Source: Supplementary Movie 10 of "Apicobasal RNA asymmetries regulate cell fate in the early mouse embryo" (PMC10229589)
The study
The authors film live preimplantation mouse embryos (FVB/N, wild type) to see where RNA, organelles and translation components lie inside cells, and how this relates to cell fate.

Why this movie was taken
It follows the endoplasmic reticulum (ER) as an embryo goes from the 16- to the 32-cell stage, in divisions that leave one sister cell outside and one inside. The embryo was injected at the 1-cell stage with RNA encoding Emerald-Sec61β (ER; green/teal) and BFP-Utrophin (filamentous actin, here outlining cells; white). No drug treatment is mentioned. Single panel. White arrowheads mark cells chosen by the authors, grey ones outer cells and orange ones inner cells. In the last frame green appears only in the labelled pair, probably because the other cells were masked. Scale bar 10 µm. The printed clock runs from 00:00:00 to 03:24:39, probably h:m:s; the frame interval is not stated for this movie.

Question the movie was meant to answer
How is the ER signal distributed in a cell before division and between its two sister cells afterwards?

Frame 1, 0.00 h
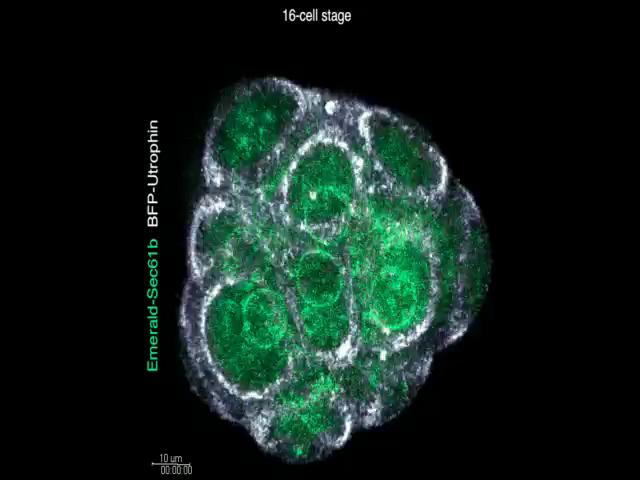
This mouse embryo is a ball of about sixteen cells making its first fate decision. In other work, outer cells keep a contact-free apical surface and tend toward trophectoderm, while enclosed cells tend toward the pluripotent inner cell mass. Some outer cells divide so that one daughter stays outside and the other ends up inside, and those daughters can inherit unequal contents. Sec61β belongs to the channel that passes newly made proteins into the ER, so Emerald-Sec61β marks ER membrane and the nuclear envelope continuous with it. Utrophin binds filamentous actin and traces each cell's cortex. The experiment asks whether ER is already polarised before division, and whether the sisters then share it equally.

Several cells are now in interphase: Sec61β draws closed rings around nuclei in the central elongated cell and the large cell beside it, so their envelopes are intact. ER fills the cytoplasm as a fine mesh, unevenly, with dense patches in one cell next to the central one. That could be real clustering or different reporter doses. One ring crosses a neighbour's cortex, suggesting overlapping depths, so polarity is hard to judge yet. Cells without rings may be out of plane or nearing mitosis.

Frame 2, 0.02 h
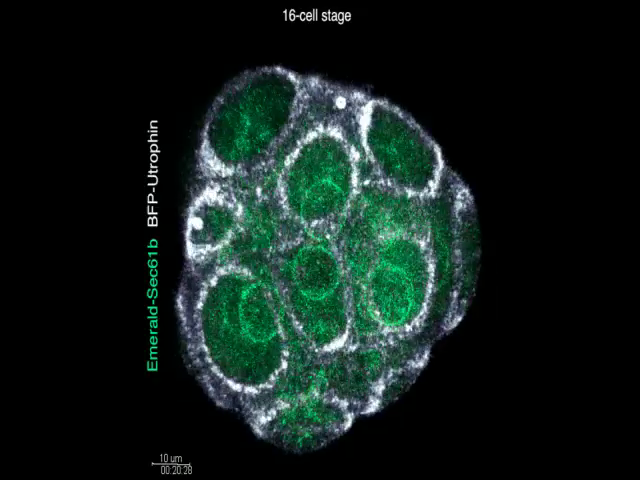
After about 20 minutes by the movie's clock, the embryo has not visibly divided, and several cells remain in interphase. Sec61β still rings the nuclei of the central cell and of the large cells on either side of it, so their nuclear envelopes have not broken down. The ring crossing a cortex also persists, which supports overlapping depths.

The ER itself is less stable. In the cell beside the central one, the dense patches have faded into a more even mesh around a clearer nuclear ring. ER tubules probably rearranged, though a small focal shift could do the same. Reporter dose is a weaker explanation than I suggested, because the RNA was injected before the first cleavage and dose cannot reposition ER within a cell.

One outer cell still has no ring, and its ER forms irregular central clumps. It may be approaching or in mitosis, or its nucleus may be out of plane. No consistent apical or basal ER bias is established yet.

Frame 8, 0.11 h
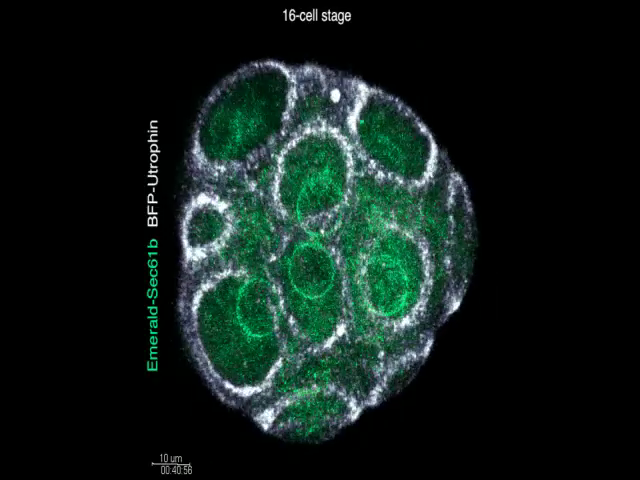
The embryo is still preparing for division: after another 20 minutes, no cell has cleaved, and Sec61β still rings the nuclei of the central cell and its large neighbours. Their nuclear envelopes therefore remain intact, while the ER around them keeps rearranging. In the cell just above the central one, ER membrane has gathered into a broader dense patch against one side of the nuclear ring, probably a local perinuclear accumulation, though a shift in depth could also expose more of it.

The upper outer cell still has no ring, and its ER remains concentrated in the middle rather than beneath its contact-free surface. This persistence suggests a stable central pool, but doesn't distinguish a long mitosis from an interphase nucleus out of plane. In the lowest outer cell, the ER clumps look finer and more dispersed.

ER arrangement thus differs between cells before any visible division, without yet showing a shared apical or basal bias.

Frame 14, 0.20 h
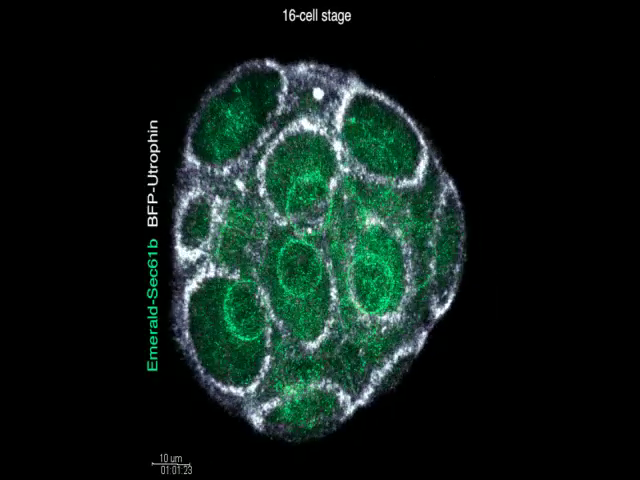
The embryo remains in the run-up to division. After another 20 minutes by its clock no cell has cleaved, and Sec61β still encircles the same nuclei, so the cells carrying them have not entered open mitosis.

The dense ER beside the nuclear ring above the central cell has persisted while the embryo shifted slightly, making a brief fluctuation less likely. Part of that ring still lies beyond the cell's actin outline, so I was too confident in assigning this pool to that cell; some of it could belong to a cell at another depth.

Both upper outer cells still lack rings. The left one keeps brighter ER strands in its middle and little near much of its cortex, while the lowest outer cell's ER looks more concentrated again, so its earlier dispersal did not last. The large cell on the other side of the central one looks narrower, from deformation or a changed optical section. No common apical or basal ER bias has emerged.

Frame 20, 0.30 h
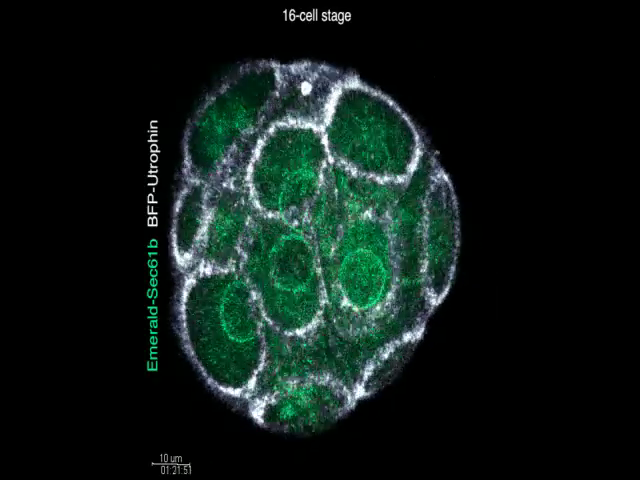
The embryo is still undivided, and the cells with visible nuclei remain in interphase. In the central cell Sec61β still encloses a darker nucleus. That ring looks coarser than 20 minutes ago on the printed clock, but its contrast has barely fallen and fine image detail is blurred here, so envelope breakdown is not indicated.

The central cell does look shorter and rounder, its length about 1.6 times its width instead of 1.8. In other animal cells cortical tension rounds the cell as mitosis begins, but deformation by neighbours or a changed optical section would do the same, and the persisting nuclear envelope favours one of those.

The neighbours' envelopes persist too: the cell to one side now has an especially bright, complete ring, and the large outer cell on the other keeps its ring. The dense ER in the cell above has thinned and spread, so that accumulation was not stable. The upper left outer cell retains its central ER, though its weaker cortical actin probably reflects a depth change. ER is still not visibly biased toward one side of the central cell.

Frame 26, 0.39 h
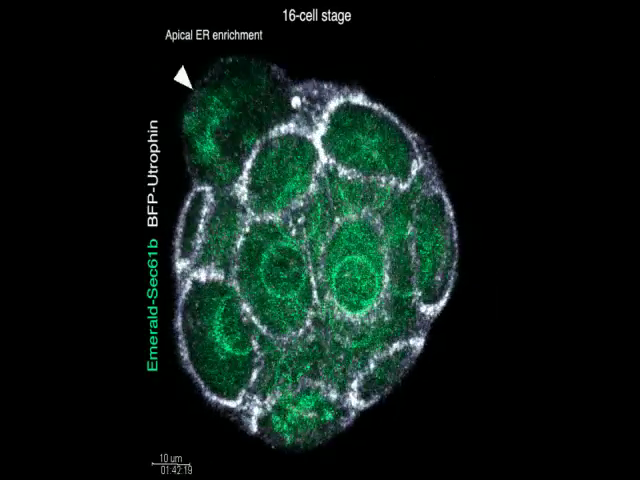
The upper left outer cell has now become polarised in its ER and has probably entered mitosis. Over 20 minutes on the printed clock it changed from a flattened cap into a large dome bulging from the embryo, as dividing cells do when cortical tension and internal pressure round them up. Its Sec61β signal, central until now, forms a crescent toward the contact-free surface, the bias the authors label apical ER enrichment. The rest of the cell is ER-poor with no nuclear ring, so the envelope may have broken down and a spindle may be excluding membrane there, though neither chromosomes nor spindle are labelled. The rounding could also have brought a new optical section into view, but the crescent's one-sidedness is clear. If it persists through an inside–outside division, the outer daughter could inherit more ER.

The central cell keeps a closed nuclear ring and nearly the same rounded outline as 20 minutes ago, so that outline was not a sign of mitosis.

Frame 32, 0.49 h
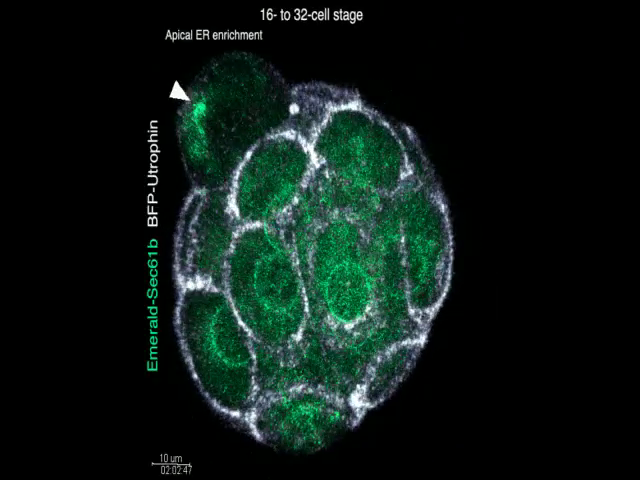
The marked outer cell has strengthened its ER polarity without yet dividing. Over another 20 minutes on the printed clock, the broad, diffuse Sec61β crescent has condensed into a narrower, brighter band just beneath one part of the contact-free surface, while the rest of the cell has become more uniformly ER-poor. Persistence through two time points makes a passing optical section a weaker explanation.

The cell remains a rounded dome with no nuclear ring and no visible furrow, which fits mitosis before cytokinesis. The ER-poor zone now fills most of the cell, so spindle exclusion alone, as I suggested, probably cannot account for it; transport along microtubules or anchoring to the apical cortex may also gather the membrane, though neither is labelled. A division plane separating this side from the deeper side would give the outer daughter most of the band.

The central cell and its large neighbours keep their Sec61β nuclear rings and show no comparable crescent, so this polarisation is not embryo-wide.

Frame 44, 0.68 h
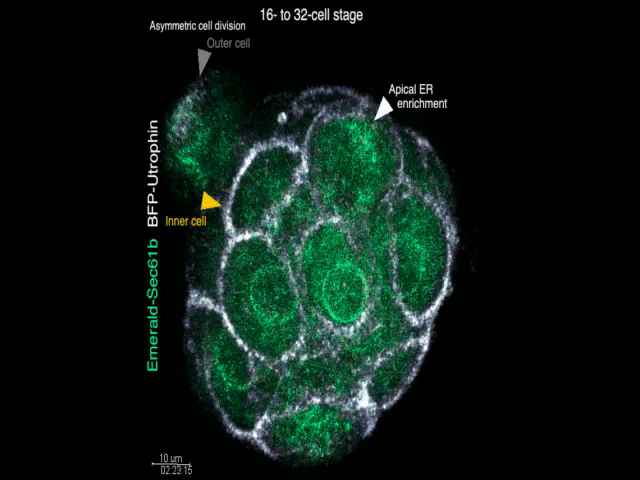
The first marked outer cell has probably divided, and a second outer cell is now polarising its ER. Within 20 minutes on the printed clock, the dome shrank and its narrow Sec61β band loosened into a broader meshwork, still mainly toward the outside, with actin now patchy at its surface. That fits an outer daughter keeping the apical pool while ER respreads at mitotic exit, although no furrow was captured and the embryo's depth has shifted.

The authors label the sister below as the inner cell. It has weaker, more even ER, suggesting unequal inheritance, but a similar actin-outlined cell already lay there before division, so I cannot trace this lineage confidently.

The upper right outer cell, still without a nuclear ring, has gathered Sec61β toward its contact-free side, less tightly than the first cell did. It is probably in or nearing mitosis. Apical enrichment thus recurs in a second outer cell, while the central cell keeps its intact envelope.

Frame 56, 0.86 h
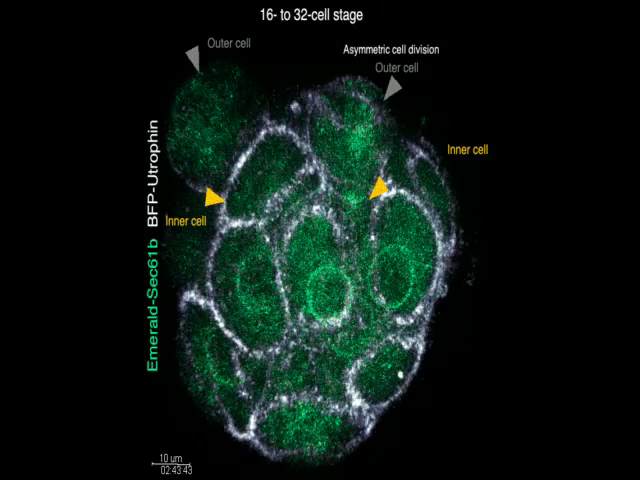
The second outer cell is now dividing along the inside–outside axis, or has just divided. Over 20 minutes on the printed clock its round profile has become a wedge tapering between its neighbours toward the embryo's interior. Most of its bright Sec61β stays in the outer part, now as a central column instead of a patch near the contact-free side, with a small bright cluster at the inner tip, where the authors point to the inner daughter. The inner side therefore receives some ER, but apparently less. No continuous actin boundary separates the pair, so cytokinesis may be unfinished or its plane tilted, and the shares cannot yet be measured.

In the first pair, the outer daughter has become a smooth dome with fine, nearly even ER, so the apical crowding was transient and probably tied to division. Its labelled sister's ER is also weak and even, making their difference less obvious. The large cell beside the second pair shows a clearer nuclear ring, so it remains in interphase.

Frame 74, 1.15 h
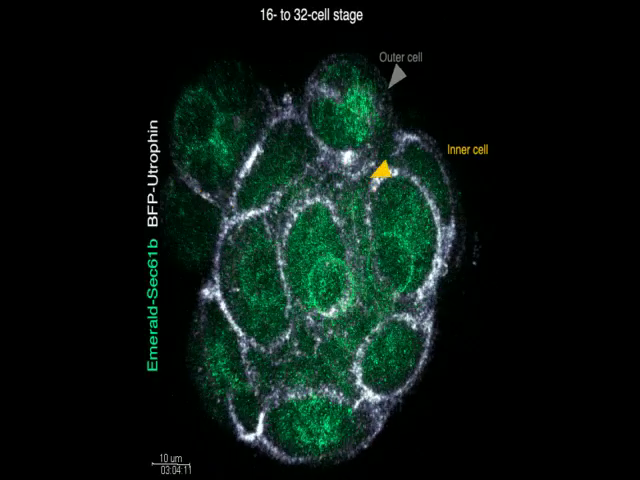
The second outer cell has now split into an outer and an inner daughter, and most of the ER in this section has stayed with the outer one. Over 20 minutes on the printed clock, the wedge became a rounded outer cell, and Utrophin-marked actin now fills the formerly open boundary below it. The bright actin focus there is probably the remains of the contractile ring, though no ring or midbody marker confirms this.

The outer daughter's Sec61β forms a dense mass along one flank rather than an apical cap, so its inherited ER has shifted sideways. The labelled inner daughter, squeezed between neighbours, has only faint, diffuse ER, and the small cluster seen at its tip has gone, by spreading or leaving the plane. This supports unequal sharing more clearly than the first pair did, although one section cannot give total amounts.

In the first outer daughter, ER now surrounds a dark round area and brightens beside it, probably a re-formed nucleus. The central cell remains in interphase.

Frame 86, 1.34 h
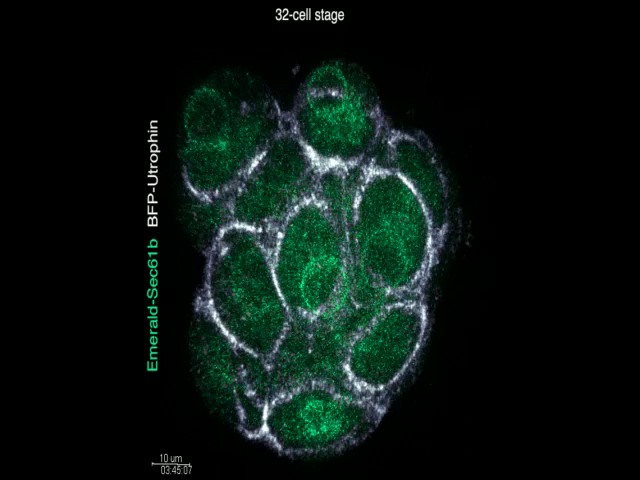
The second outer daughter has left mitosis and is rebuilding an interphase ER. Over about 41 minutes on the printed clock, its dense flank mass first persisted, then loosened into a broader mesh, while a Sec61β ring emerged near its outer surface, probably a reassembled nuclear envelope. An actin band crosses that ring, so depths may overlap. The sideways ER pool was therefore transient, like the first cell's apical crescent, and probably reflects mitotic organisation.

Below it, the bright actin focus has merged into a thick, continuous boundary, consistent with cytokinesis giving way to a cell–cell contact. The narrow region beneath, where the authors marked the inner daughter, remains ER-poor, so redistribution within the outer cell has not erased the apparent difference between sisters.

The first outer daughter now has a clear nuclear ring, strengthening the case that its nucleus re-formed. The cell beside the central one keeps its bright, complete ring, whereas the central cell's own ring has become faint, which a change of section could explain. Neither has divided, so the authors' 32-cell label marks an embryo whose cells divide asynchronously.

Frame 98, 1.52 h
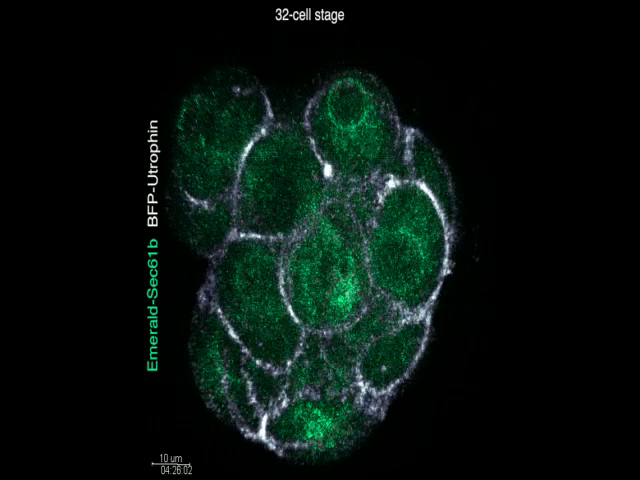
The bright-ringed cell beside the central one may finally be leaving interphase. About 41 minutes ago on the printed clock, Sec61β drew its sharpest nuclear ring yet. It then broke into several nested arcs around a bright spot, and now there is no closed ring, only a dense ER patch along one flank of a broader, rounder cell. Envelope breakdown with ER clustering would fit, but the embryo has shifted in depth, and a grazing cut through the envelope could look similar. The central cell has also lost its already faint ring, without ER clustering, and a change of section could explain that too.

The second outer daughter is firmly in interphase: its nuclear envelope is now a complete ring around a darker nucleus, with ER mesh mostly on the inward side, so the earlier flank mass has not re-formed. The thick actin boundary below it has given way to a compact focus at one corner, perhaps a midbody remnant or a junction. My reading of a matured, continuous contact was therefore premature.

Beneath the first outer daughter, the inner cell shows a larger profile with weak ER and a dim centre, still poorer than the second outer daughter's mesh.

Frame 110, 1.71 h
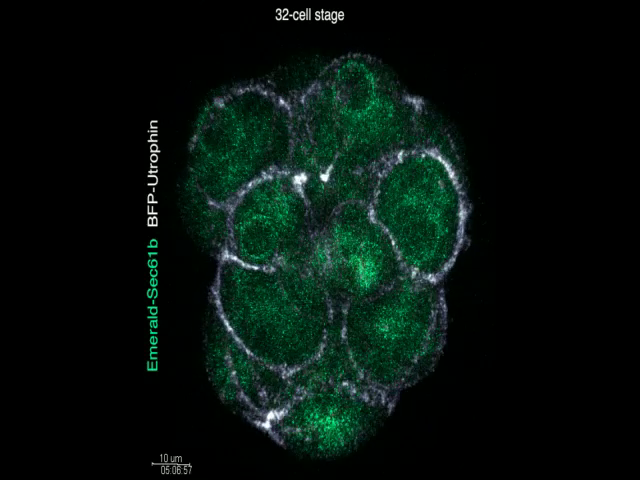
The embryo's recently divided region is settling back into interphase. Over about 41 minutes on the printed clock, the cell beneath the first outer daughter shrank in profile, filled with ER mesh and gained a clear Sec61β nuclear ring, with a bright actin focus at one corner. Its earlier large, dim, ringless profile could have been mitotic, with this focus a midbody remnant, though a depth shift could also explain the change. If it did divide, it is unlikely to be the inner sister just born, so my comparison of its weak ER with the outer daughter's was unsafe; its mesh now looks similar.

The second outer daughter keeps its nuclear ring and inward ER. The cleft between the two outer daughters has narrowed, perhaps as they spread against each other after division.

The dense flank patch in the cell beside the central one has persisted without a closed ring, making a single grazing cut less likely, but its fragmentary outline shows no definite division. Its outer neighbour briefly showed a clearer ring, so it remains in interphase. The central cell is broader and still ringless, and the lower outer cell near it shows a much larger profile with ER drawn into its middle. Either could be rounding for mitosis, but this much change across the embryo also fits a shift in depth.

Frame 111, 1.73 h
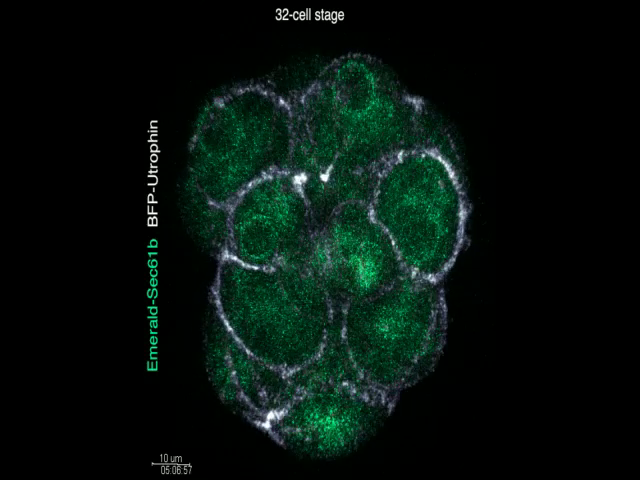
No biological time has passed: the printed clock still reads 05:06:57, and every Sec61β and Utrophin structure matches the previous frame, so the movie is holding one time point. The unchanged patch in the cell beside the central one therefore adds no evidence that its ER arrangement is stable or that it is in mitosis.

The held section does limit the answer about sisters. The first outer daughter now has sparse, fairly even ER, with only a faint dark area near its outer side where its nucleus may lie, while the cell beneath it has a denser mesh around a clear nuclear ring. If these two are sisters, the outer one shows no lasting ER excess here; if they are not, the comparison says nothing about inheritance. The lineage is uncertain and one section cannot give total ER, so the clearest evidence for unequal sharing remains the second pair just after its division.

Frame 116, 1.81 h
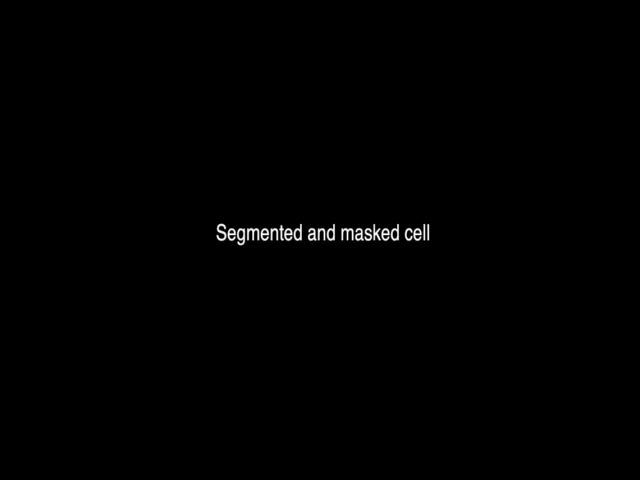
The embryo gives no new evidence here: a title card announcing a segmented and masked cell replaces it, so nothing can be said about its ER or its divisions over this interval.

The card does mark a change in how the question will be asked. Isolating one cell's Sec61β within its outline should remove neighbours' ER, which has confused my assignments where nuclear rings crossed actin boundaries. It may also show which daughters the authors consider sisters, the main uncertainty in the first pair. Masking depends on where the boundary is drawn, though, and a single masked section would still not give each daughter's total ER.

The background's final time, 03:24:39, is earlier than the 05:06:57 just reached, so the clock probably restarts and an earlier stretch around the divisions is probably shown again.

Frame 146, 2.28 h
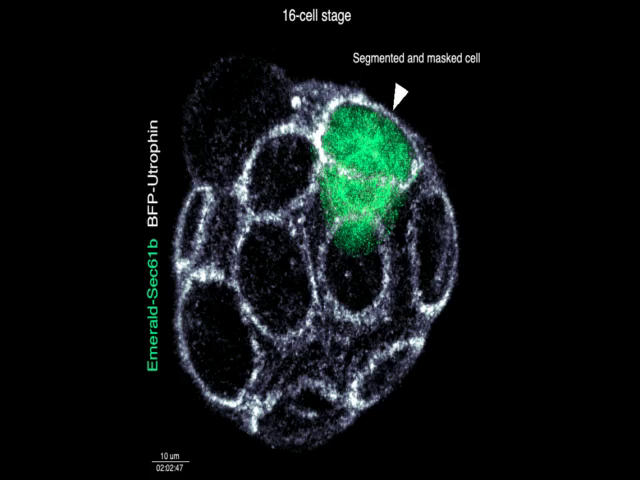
The outer cell isolated here has not divided yet, and its ER is spread widely with no clear apical crescent. The actin layout, including the faint dome beside this cell, repeats the embryo as first shown at 01:42:19. The new clock reads 02:02:47, one time point later, so this is a replay. The cell is the second outer cell, two time points, about 41 minutes, before its apical ER enrichment appeared.

Its Sec61β fills the region beneath the contact-free surface, brightest in the middle, and continues inward past two actin boundaries. The actin is probably near one section and the ER a sum through depth, so those boundaries belong to neighbours and need not separate sisters, unless the mask includes other cells' ER. The cell thus reaches deeper than its earlier outline suggested. A dimmer patch edged by brighter ER in the deeper part could be the nucleus. If so, the section I followed simply missed it, and the absence of a ring there did not by itself mean the cell was nearing mitosis.

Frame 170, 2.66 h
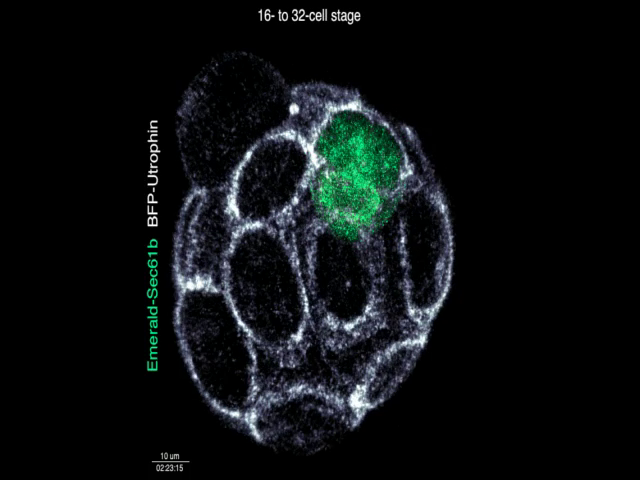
The outer cell is rounding up, probably on entering mitosis, while its ER shifts inward into a central column and a deeper pool. Over about 20 minutes on the printed clock, the cell has withdrawn some of its inward extension and its projected area has fallen by about a fifth, as rising cortical tension would cause. Relative to the cell's own average, Sec61β has fallen beneath the contact-free surface and risen in the deepest part, with a brighter streak down the middle joining a curved band in the deeper half. The overall dimming is mostly a display effect, because the same cell hardly dimmed when first shown.

The band partly encloses a dimmer area, probably a persisting nucleus, though a spindle region excluding membrane is possible. A deep nucleus would suit the coming division: in 8-cell embryos, blastomeres that divided asymmetrically had basal or central nuclei (PMC4111899). No furrow splits the cell, so division has not visibly begun.

The actin matches the embryo as first shown at 02:02:47, one time point before I described ER gathering apically. The lack of an apical cap here therefore doesn't contradict that enrichment; it dates its appearance to the next interval.

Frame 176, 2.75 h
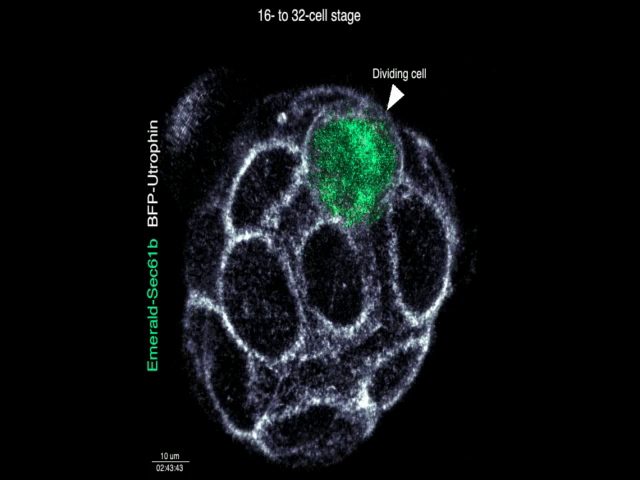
The cell is now rounded up and very probably in mitosis, with its ER gathering toward the embryo's surface before the split; the authors label it "dividing cell". Over about 20 minutes on the printed clock, Utrophin came to trace a single smooth, near-circular cortex around most of the Sec61β signal, and the dimmer area edged by an ER band disappeared. This fits cortical rounding and nuclear envelope breakdown, with envelope membrane merging into the ER, though chromosomes are unlabelled. Sec61β is brightest in an off-centre patch in the outer half, with a smaller pool at the inner tip and dimmer ER between and along one flank. No furrow is visible, so nothing has yet been shared out.

The actin repeats the time point first clocked at 02:23:15, when the second outer cell was labelled for apical enrichment. The masked pattern matches what I saw then almost point for point, so the bias did not come from overlapping neighbours' ER. It developed within a single interval, as the cell rounded, and this view repeats that observation without being a second case.

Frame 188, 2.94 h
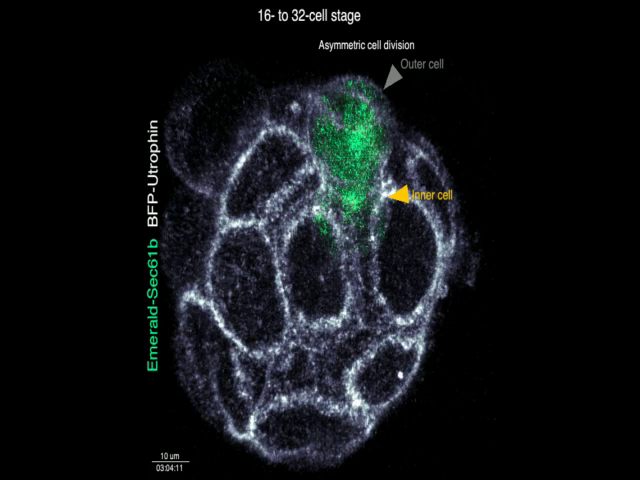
The rounded cell is now dividing along the inside–outside axis and leaving most of its ER outside. Over about 20 minutes on the printed clock, its Sec61β territory went from nearly round to about 40% longer, with a broad outer part, a narrow waist and a fainter extension between the deeper neighbours. Anaphase elongation followed by cytokinesis would produce this shape. Bright actin flanks the waist but draws no continuous boundary across it, so separation may be incomplete.

The outer daughter holds a dense, central ER column, and the inner one has a small bright cluster near the waist and otherwise sparse ER. About 70% of the displayed Sec61β signal lies on the outer side of the waist. The inner side's faint wings overlie neighbours' actin outlines, probably because it lies partly at other depths. Unequal sharing is therefore apparent, although the daughters' volumes are unknown, and an equal ER concentration in unequal cells would also give unequal amounts. The outer part's mean signal is higher as well, which argues against size alone.

This is the second outer cell's wedge, shown again with its neighbours' ER removed.

